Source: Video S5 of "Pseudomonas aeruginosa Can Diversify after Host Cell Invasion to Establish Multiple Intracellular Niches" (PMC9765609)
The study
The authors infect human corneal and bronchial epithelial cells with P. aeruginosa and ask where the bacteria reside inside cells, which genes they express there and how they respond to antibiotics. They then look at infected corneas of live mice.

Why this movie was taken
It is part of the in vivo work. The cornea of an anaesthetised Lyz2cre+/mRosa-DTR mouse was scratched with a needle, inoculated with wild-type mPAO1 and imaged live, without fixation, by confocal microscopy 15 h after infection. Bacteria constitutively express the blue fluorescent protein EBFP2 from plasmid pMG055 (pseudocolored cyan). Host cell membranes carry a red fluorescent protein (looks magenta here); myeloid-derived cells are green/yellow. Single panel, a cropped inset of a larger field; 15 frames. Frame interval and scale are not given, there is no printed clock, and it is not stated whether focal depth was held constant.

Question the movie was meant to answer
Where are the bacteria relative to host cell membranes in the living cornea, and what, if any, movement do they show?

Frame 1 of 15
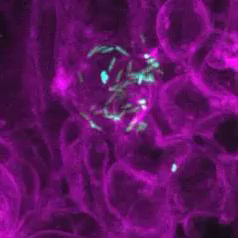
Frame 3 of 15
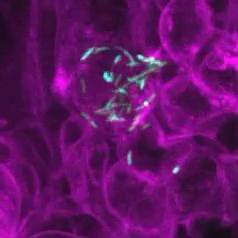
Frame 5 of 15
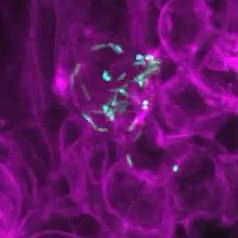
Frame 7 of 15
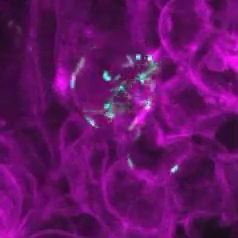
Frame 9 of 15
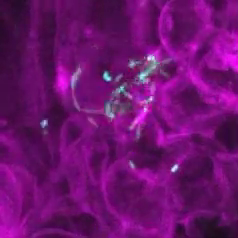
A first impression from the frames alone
Boundary-hugging bacteria switch from constant redistribution to near-arrest while the boundary stays. Seen: in frames 1-7 rim occupancy is remade at almost every step (top arc in 1-3, left wall in 4, top again in 5-6, left wall in 7), always on the same curve. In frames 11-14 two upper-left rods keep their positions and angles. Established: motile rods accumulate and align along walls, and in cultured cells P. aeruginosa swims in blebs and twitches in cytosol. Inference: the population may change motility state inside one host compartment through attachment, energy loss, thickening host contents or light damage. The arrest begins at about the time the imaged depth starts to shift, but fixed poses are not simply produced by loss of depth. At about 6 minutes per frame, swimming and twitching cannot be told apart.

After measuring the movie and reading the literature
Bacteria in one corneal cell gradually stop moving
In one infected cell of a living mouse cornea, bacteria lining a round membrane pocket were almost completely rearranged between images six minutes apart, but about an hour into imaging the few still visible there mostly kept their places; why, and how much lost imaging depth adds to this, cannot be told from this movie.

What cannot be tested comes first: the files hold no z-resolved view of this cell, no fast imaging, no low-light control, no mutants and no host-viability dye. The cause is therefore open, and everything below concerns one compartment in one mouse.

A round membrane pocket in an infected corneal cell holds rod-shaped bacteria, many lying along its edge. The first reader saw them rearranged at nearly every early frame and later fixed. The pixels agree. Movie S4 carries the same sequence, better encoded, with a clock: one volume every 6 min 8 s for 86 min.

In steps 1-6, 5 of 34 rim peaks had a counterpart in the previous frame; in steps 7-10, 12 of 18; in steps 11-13, 7 of 11. On the upper-left arc the counts were 2 of 18, 3 of 7 and 5 of 6, against 7 of 109 between distant frames. The last figure rests on two rods. Rim correlation rose from 0.04-0.60 to 0.81-0.96, above the maximum of 0.72 for distant frames.

The change is not a clean switch, nor confined to the boundary. The interior stabilises too, from 21 of 62 matched peaks to 29 of 42 by steps 7-10. The rim relapses at 9-11, its left-wall blob still shifts 7-12 pixels per frame in 7-9, and a lower-left rod was settled from about frame 6.

Lost depth is the main complication. S4 side views show the deeper edge of the stack climbing steadily and entering the displayed slab at about frame 10, just before the fixed poses on the upper-left arc. Tissue also shifts then, and signal on that arc is lower than in any earlier frame. Against depth loss as the whole story: the interior slows earlier, rods settle at a site empty in frames 7-10, and masking half the arc at random almost never reproduces late stability from early frames. Depth loss probably does explain the fading at 14-15.

Repeated illumination is a serious candidate; Magnetospirillum slow to a halt under bright blue light. Three objects elsewhere still shift late, which argues only against complete field-wide arrest. Attachment, crowding or a failing host cell fit as well. Six-minute sampling cannot tell swimming from twitching.

The paper describes rapid swimming in blebs and a separate stationary vacuolar group, not a change with time. The original bleb-motility paper could not be read. What remains new is one time course: a modest observation and a caution for long live recordings.

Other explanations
1. Loss of depth or tissue movement: FOR, slab cut from frame 10, tissue change at 10-12, upper-left signal lower in 10-13, fixed poses on that arc coincide. AGAINST, interior slowing earlier, newly arrived rods, rim bacterial area in 10-13 (333-397 px) not below frames 1-3 (313-360), masking test. As main cause: about 0.2; as the cause of the loss at 14-15: about 0.9.
2. Compression holding old pixels: FOR, S5 is 0.02 MB with block artefacts. AGAINST, S4 inset gives the same curve. About 0.02.
3. Light damage, drying, cooling: FOR, repeated short-wavelength excitation (established for EBFP2); Magnetospirillum slow to a stop under bright 450 nm light. AGAINST complete field-wide arrest only: in S6 a rod at a junction moves between frames 11 and 14, a bright aggregate reorients at 9-10, and a rod below the bleb turns at 11-12; these are 3 objects, in changing tissue and depth. Not excluded.
4. Attachment or jamming: FOR, rim and clump both stabilise. AGAINST, attachment not seen directly. Cannot be tested.
5. Host cell failing: FOR, tissue changes at 10-12; motility loss accompanies permeabilisation in culture with antibiotic. No viability dye. Cannot be tested.
6. Chance or preferred resting sites: FOR, frames 5 and 14 correlate 0.72. AGAINST, consecutive matches 5 of 6 late against 7 of 109 at distance, though only 2 rods. About 0.08.

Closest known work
Nearest in the same setting: PMC9765609 (source, opened): same cell, swimming in blebs; no change over time described.
Nearest in behaviour: PMC6817740 (opened): Magnetospirillum in a microchannel slow gradually to a stop, light judged most likely; different organism, no host.
PMC8853526 (opened): loss of bacterial motility and replication as cultured corneal cells permeabilise; effector-null mutant, antibiotic present.
PMC6703432 (opened): cultured corneal cells, swimming in blebs, pilus-driven movement in cytosol; no arrest in a bleb in passages read.
PMC12339937 (opened): later in vivo work on vacuole escape; no arrest in passages read.
PMC3776860 (opened): bleb niches; no motility result found.
PMC11753501 (abstract only): E. coli swim along walls of circular cavities.
PMC13432727 (abstract only): review of motility suppression.
PMC2346716 (original bleb-motility paper): not in the open collection, so an earlier report is not ruled out.
Left as new: only the time course, in one bleb of one living cornea.

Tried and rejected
Rejected: compression, lateral drift, bleaching, depth loss as sole cause, a rim-only effect, a clean switch at frame 11, a complete field-wide arrest. Withdrawn from my first draft: that the rim rods themselves were already still in frames 7-9; their blob shifts 7-12 px per step. Weak test: an oriented template gave 0.88-0.96 at frames 11 and 13 but also 0.63 at frame 5. Masking test is not informative for steps 7-8, where 38-46% of masks reach 0.88. Micrometre calibration by script failed, so no speeds are given.

